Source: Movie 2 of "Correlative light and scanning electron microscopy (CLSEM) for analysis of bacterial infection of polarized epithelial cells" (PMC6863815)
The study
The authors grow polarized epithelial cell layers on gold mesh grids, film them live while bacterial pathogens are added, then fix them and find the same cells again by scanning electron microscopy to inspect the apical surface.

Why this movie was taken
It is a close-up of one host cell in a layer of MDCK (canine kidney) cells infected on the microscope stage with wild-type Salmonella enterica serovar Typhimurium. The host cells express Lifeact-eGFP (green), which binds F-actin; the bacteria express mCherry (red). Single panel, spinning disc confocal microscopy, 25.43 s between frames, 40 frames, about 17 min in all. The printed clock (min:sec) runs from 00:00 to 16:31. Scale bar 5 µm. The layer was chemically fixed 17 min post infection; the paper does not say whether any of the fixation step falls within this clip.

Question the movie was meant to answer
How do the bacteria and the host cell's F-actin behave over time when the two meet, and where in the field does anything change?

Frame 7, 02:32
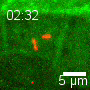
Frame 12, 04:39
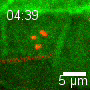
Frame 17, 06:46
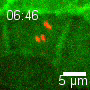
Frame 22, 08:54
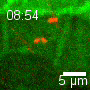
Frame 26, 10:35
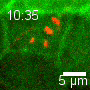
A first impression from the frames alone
Probable sister bacteria on the same cell: one triggers a ruffle, the other does not. Frames: a segmented body arrives by 01:41, parts into two short rods by 04:14, and they stay within about 3 µm of each other. One raises a ruffle from 12:42; the other never gains its own patch by 16:31. They share arrival time, host cell and approximate position, which removes many usual explanations for unequal invasion. Knowledge: SPI1 expression varies among genetically identical Salmonella. Inference: sisters may inherit unequal secretion machinery, adhesin or flagella, or one may simply dock first by chance. Sisterhood is probable, not proven, and identities could have swapped when the two lay close.

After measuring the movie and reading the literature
Likely sister Salmonella: one ruffles the host cell
A waisted Salmonella settled on a host cell and parted into two short rods; about eight and a half minutes later one set off an actin ruffle while its probable sister, about 3 µm away, did not, which is one pair only and no more than chance would often give.

What cannot be tested comes first. Whether sister Salmonella invade more or less alike than unrelated neighbours needs many parted pairs and a reporter of invasion genes. This recording has two parted pairs, one discordant and one with no ruffle at all, and no reporter. The cause of the difference is untested.

What is seen is sound. A waisted body about 2.7 µm long is on the cell at 01:41, stays joined for six frames and is two rods 2.3 µm apart at 04:14. Each rod is about 1.3 µm long, against about 2 µm for most neighbours, which suggests division more strongly than the waist, since separately arriving rods also line up end to end here and the waist almost vanishes in frame 8. Sisterhood is probable, about 85%. The pair can be followed to the end, with one touching frame bridged; a swap within it would change nothing.

At 12:42 green rises beside the east rod, from -2.5 to 19 above background, then 53 and 73, and opens into a ruffle. The west rod shows no such step. It sat on slightly brighter green beforehand, which I cannot explain, and brightens late only as the ruffle edge reaches it. Frame 1 is a copy of frame 31.

Unequal inheritance is not needed. Only 5 of 22 longer tracks in the wide view show a strong green rise. If bacteria act independently, a pair with at least one ruffle would then disagree 87% of the time, and 67-88% under other selections. These tracks are rough, and this shows compatibility with chance, not proof. An unrelated pair also begins with one ruffler. The sisters' movement before the ruffle did not differ detectably, so earlier docking is not shown. A heritable SPI1-ON state makes a fresh split between sisters less attractive. Follow-up is only 3.8 minutes.

The source's Fig. 5A shows both short rods and the ruffle but omits the parting; its legend says loosely adhered Salmonella were lost before SEM. Division is not mentioned in the passages, Methods or supplement read. The nearest paper describes invasive Salmonella doublets, one dividing after invasion; the same laboratory reports 'futile' and 'invasive' adhesions in MDCK cells. What remains new is one case in a different order: parting first, then a ruffle by one of the two.

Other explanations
Cause:
1. Unequal inheritance of secretion system, adhesin or flagella: about 12%, untested. For: SPI1 is bistable. Against: SPI1-ON is described as heritable for several generations, so fresh sisters should tend to agree.
2. The ruffle suppresses or displaces the second sister: about 5%. For: its edge reaches that rod in frames 36-38. Against: the rod had no patch before; in Movie 1 a neighbour was taken up by a spreading ruffle.
3. Something else, such as a local difference in host surface: about 8%. For: the non-ruffler sat on slightly brighter green. Untested.
Origin, a separate question:
4. Two unrelated cells end to end: about 15%. For: two separately arriving rods line up end to end at the top right from frame 28; the waist is nearly absent in frame 8. Against: that pair keeps full-length rods; this body gives two half-length rods.
5. Tracking, focus, fixation or display artefact: under 3%; the ruffle grows over ten frames while neighbours keep moving, and Fig. 5A shows it too.

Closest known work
Nearest: PMC9325389 (opened, passages): waisted 3-4 µm S. Typhimurium doublets are motile, SPI1-expressing, 46% of single-bacterium ruffle events in HeLa, and one invading doublet later divides in two. Left as new here: the doublet parts first on MDCK cells and one of two daughters ruffles later (1 pair). 
PMC10018140 (opened, passages): same laboratory and MDCK system; only a subset of adhesions is invasive, others 'futile'; ruffles about 90-120 s after adhesion. Here the ruffle came 11 min after landing. Not sisters.
PMC3406100 (opened, passages): transient stopping versus irreversible TTSS-1 docking; cooperative entry at ruffles. Not sisters.
PMC6173691 and PMC7909444 (opened, passages): SPI1 bistability, heritable ON state. No sister pair at a host cell in the passages read.

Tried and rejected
Correction: my first report said no other parting pair was recognised in Movie 1; a closer look found one, with no ruffle by either rod. Identity swap: unlikely and harmless. Ruffler docking earlier: no detectable difference in steps. Frame 1 as real start: copy of frame 31. Second sister gaining its own patch at frames 36-38: read as ruffle edge. Base rate changed with selection, discordance expected 67-88%.

